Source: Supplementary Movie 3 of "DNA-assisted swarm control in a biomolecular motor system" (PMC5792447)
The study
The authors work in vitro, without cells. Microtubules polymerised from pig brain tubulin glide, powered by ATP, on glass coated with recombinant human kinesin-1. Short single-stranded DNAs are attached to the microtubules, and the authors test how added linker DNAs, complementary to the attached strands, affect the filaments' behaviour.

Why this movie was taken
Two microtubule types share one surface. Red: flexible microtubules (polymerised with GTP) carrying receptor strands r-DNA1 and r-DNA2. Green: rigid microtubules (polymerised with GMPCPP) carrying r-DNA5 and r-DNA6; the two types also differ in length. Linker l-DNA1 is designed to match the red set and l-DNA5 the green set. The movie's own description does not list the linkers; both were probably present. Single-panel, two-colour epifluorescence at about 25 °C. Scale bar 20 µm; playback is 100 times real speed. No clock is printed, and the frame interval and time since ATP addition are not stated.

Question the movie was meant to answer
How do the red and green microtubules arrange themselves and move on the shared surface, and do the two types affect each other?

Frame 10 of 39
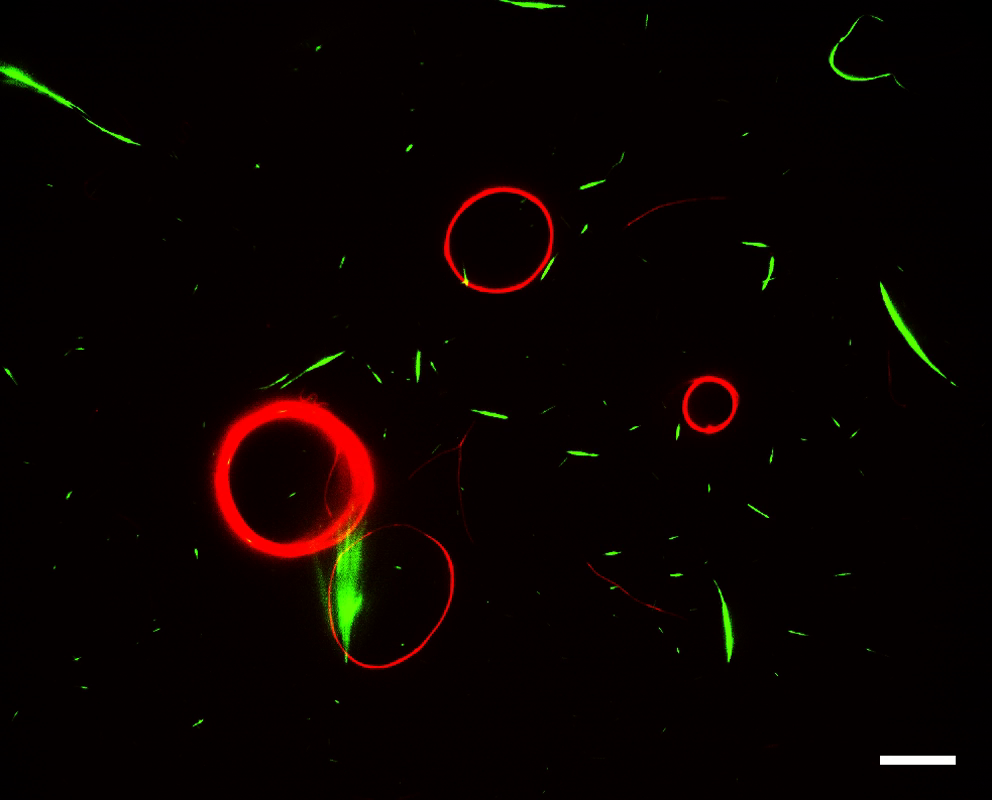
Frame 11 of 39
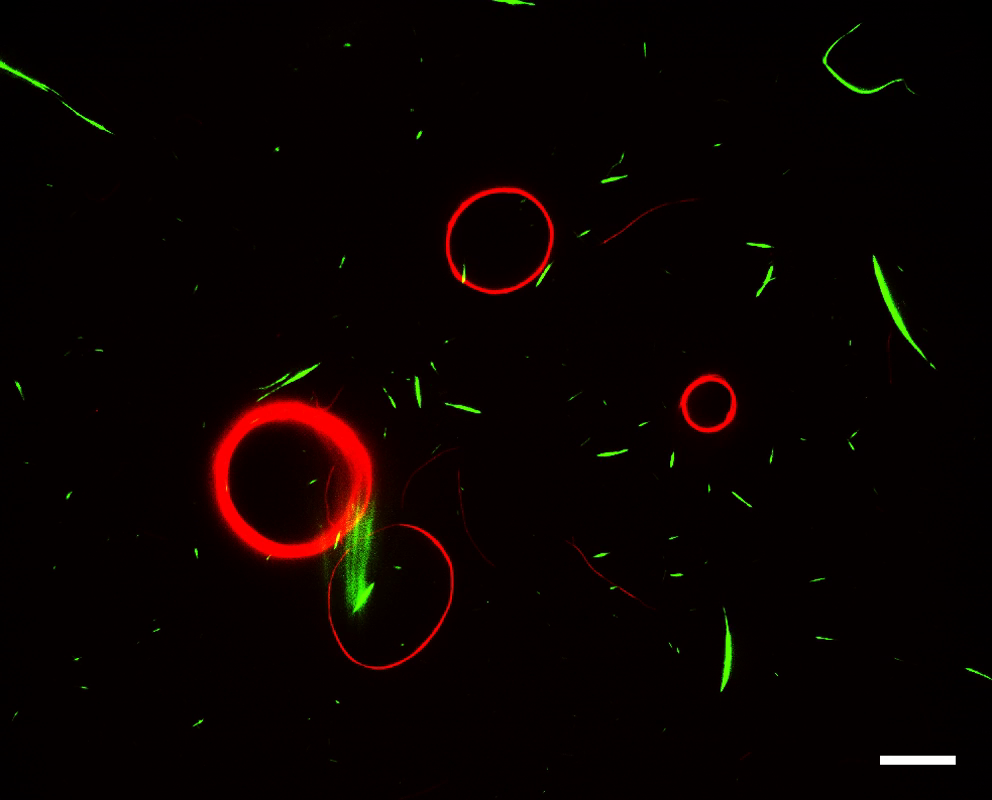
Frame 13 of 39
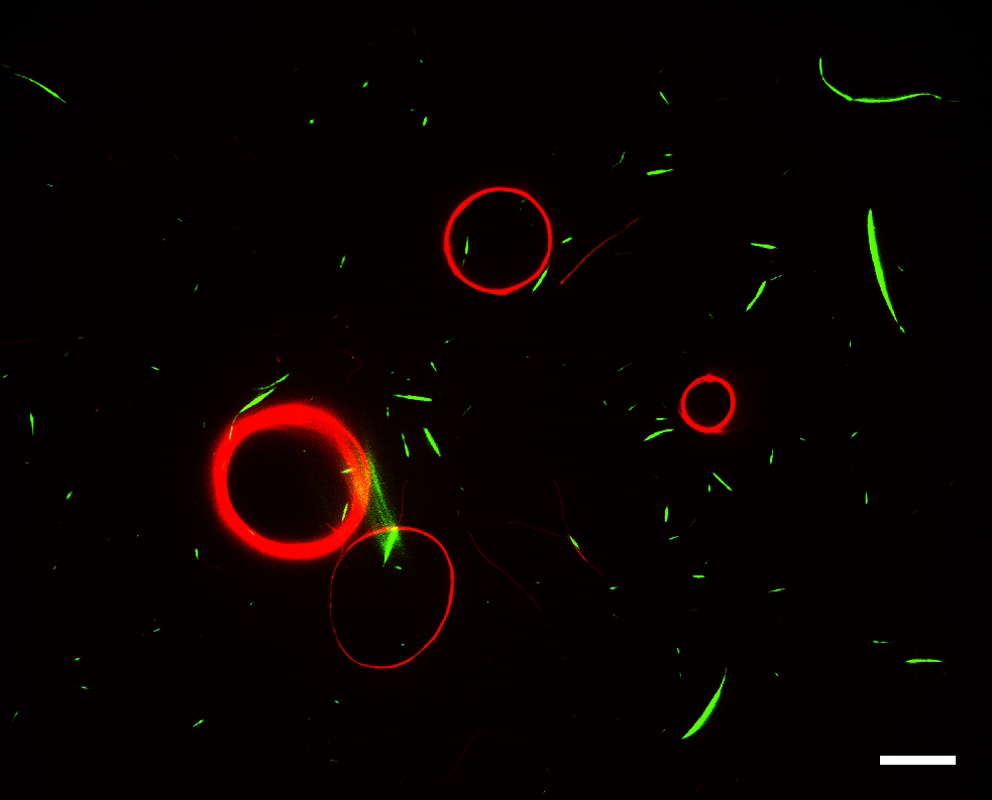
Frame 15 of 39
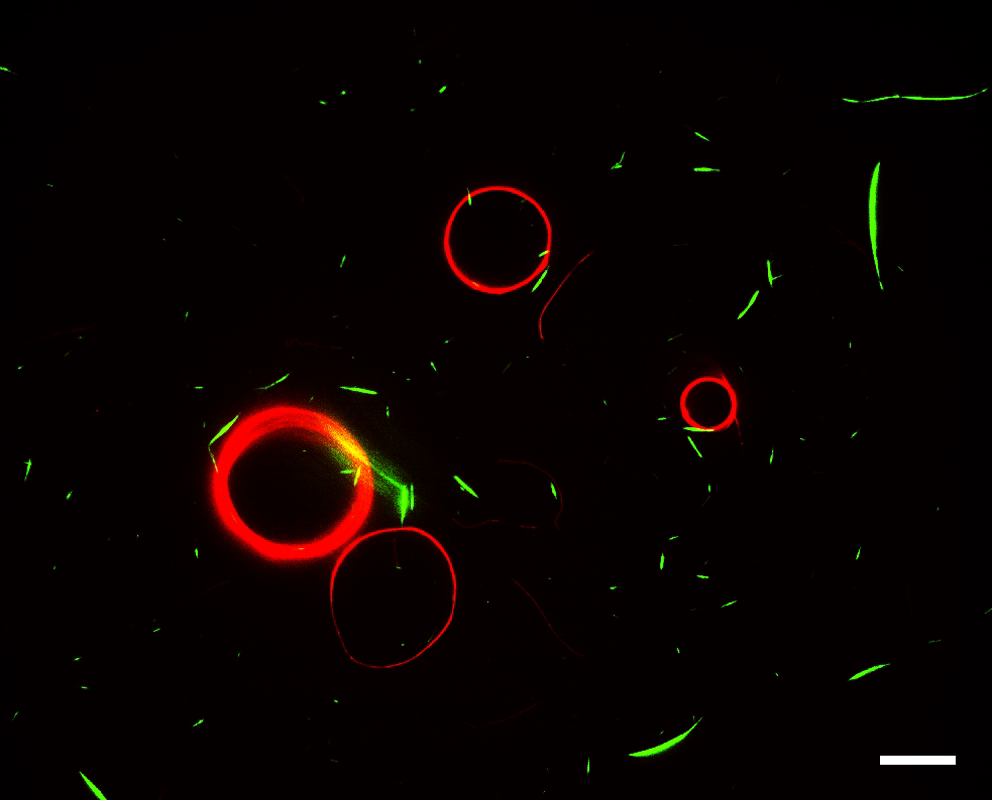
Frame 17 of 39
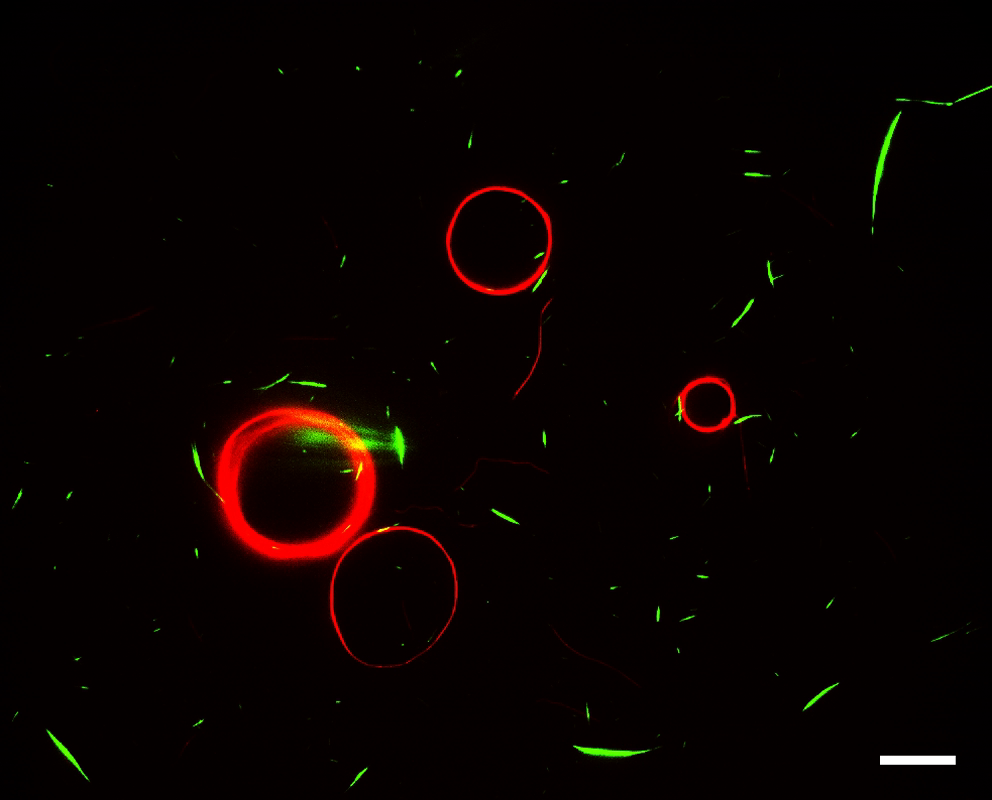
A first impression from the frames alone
The loop's outline stays put while its filaments circulate, then relaxes at nearly constant perimeter. The dim segment moves round the loop, but the elongated outline does not turn with it. The material flows along a fixed shape, like a tank tread, so shape is held in the path each filament inherits from the one ahead. The loop then becomes nearly circular over roughly one turn, with little apparent change in perimeter. Removal of the rigid aggregate may have started the rounding, but a curvature-smoothing process that acts as filaments recirculate would also explain why it takes about one revolution.

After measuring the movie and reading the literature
Filament loops keep their outline while circulating
In three of three rings where both could be measured, linked microtubules ran round an outline that stayed nearly still, like a tank tread; in the ring singled out, the outline became rounder over about one turn and later lengthened again, for a cause that was not tested.

What could not be tested comes first. No kinesin-density series, multi-turn recording or matched contact-free loop exists here, so the cause of the shape change is inferred.

The thin loop is a closed bundle of flexible microtubules driven by surface kinesin. I traced it in all 30 data frames (10-39) with drift below 0.4 px. Brightness marks run round it at 22-26 degrees per frame in 28 of 29 frame pairs, one turn in 15.2 frames. Averaged curvature moves only -2 to +1.5 degrees per frame. In frames 10-19 filaments cover over half a turn while the long axis stays within 109-115 degrees. Aspect ratio falls from 1.217 to 1.035 by frame 27 and perimeter stays at 109.8 ± 0.36 µm, though fixed area would predict only a 0.7% change.

Circulation along a nearly fixed outline was found in 3 of 3 rings where both could be measured: this loop, the upper ring and one Movie 2 ring, the last over only half a turn. Two further rings and Movie 4 were not measurable. The likely reason is path-following, stated for single simulated microtubules in PMC8866476.

The outline is not perfectly fixed. The axis turned about 30 degrees with the flow in frames 21-26, the upper ring's radius pattern drifted slightly with the flow, and one kink, formed where a red bundle merged, was carried along at about 18 degrees per frame.

Rounding is less clear. It occurred in 2 of 3 rings, and both re-elongated: this loop to 1.087 at frame 38, the upper ring from 1.004 to 1.146. Contact with other structures is my preferred cause (50%): fastest rounding coincides with the green aggregate leaving, and the upper ring stretches after rigid bundles cross it. Against this, rounding began earlier, the upper ring was still 1.009 during the crossing, and the thin loop's late elongation had no green contact. Smoothing carried by circulating filaments (35%) gains from outline changes aligning at -16 to -20 degrees per frame in the first half, but not in the second, and they do not follow brightness.

The paper reports circular motion; its text as read, Figs 3 and 4 and keyword searches of the supplements show no shape analysis. What is new is a modest measurement of a known principle in closed rings.

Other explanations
(1) Smoothing carried by recirculating filaments (first reader), about 35%. For: decay 8-11 frames against 15.2 per turn; first-half outline changes align best at -16 to -20 deg/frame, near the filament speed (p 0.016 was computed at -23.7, and the -16 peak was picked afterwards). Against: second half shows no such alignment (p 0.13); no correlation with bundle brightness (r 0.08, 0.04); both rings that rounded re-elongated; Movie 2 ring did not round in half a turn. One loop cannot test whether relaxation time scales with turn time. 
(2) Rigid rotation of an elliptical ring: rejected for these 3 rings; shape does not turn with the material. 
(3) Illumination, bleaching or focus: unlikely; the pattern recurs after one turn and linear speeds agree (7.2 and about 6.5 µm/frame; checks, second value my arithmetic). 
(4) Outline held only by the thick ring: insufficient, since the upper ring and Movie 2 ring have no such neighbour; it may still pin the thin loop's upper left. 
(5) Tracing or drift artefact: rejected for the large change in AR; AR differences of about 0.03 are within method disagreement.

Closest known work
Nearest opened: PMC8866476 (passages): simulated gliding microtubules follow the trajectories of their leading tips and conformation 'freezes' once the tip is bound. Same: path inheritance. Differs: single 5 µm filaments, open paths under external force. Left as new: only its measurement in closed, DNA-crosslinked rings (3 of 3), with shape change at near-constant perimeter. 
PMC6079095 (passages): same group and system, circular swarms versus DNA, stiffness and length; no shape dynamics in the passages read. 
PMC5792447, the source: circular motion, no shape analysis in the text read. 
Nine other searches gave no outline-relaxation paper by title and abstract; classic spool and actin-ring papers may lie outside this open collection, so absence is weak evidence.

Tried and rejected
Outline change against local brightness: no correlation (r 0.08, 0.04). Co-moving alignment: positive in first half (best -16 to -20 deg/frame), negative in second half, where lab-frame localisation was significant instead (p 0.0095). My first draft called this 'no single clear speed', which was wrong for the first half. First tracing and segmentation of the upper and small rings used mis-read centres and were discarded, redone in a check. Small-ring shifts reached the 60 deg search limit and its radius pattern scattered by ±45 deg, so it is not counted. Intensity mode-1 phase is contaminated by glow from the thick ring and was not used. Movie 4 circulation could not be measured.

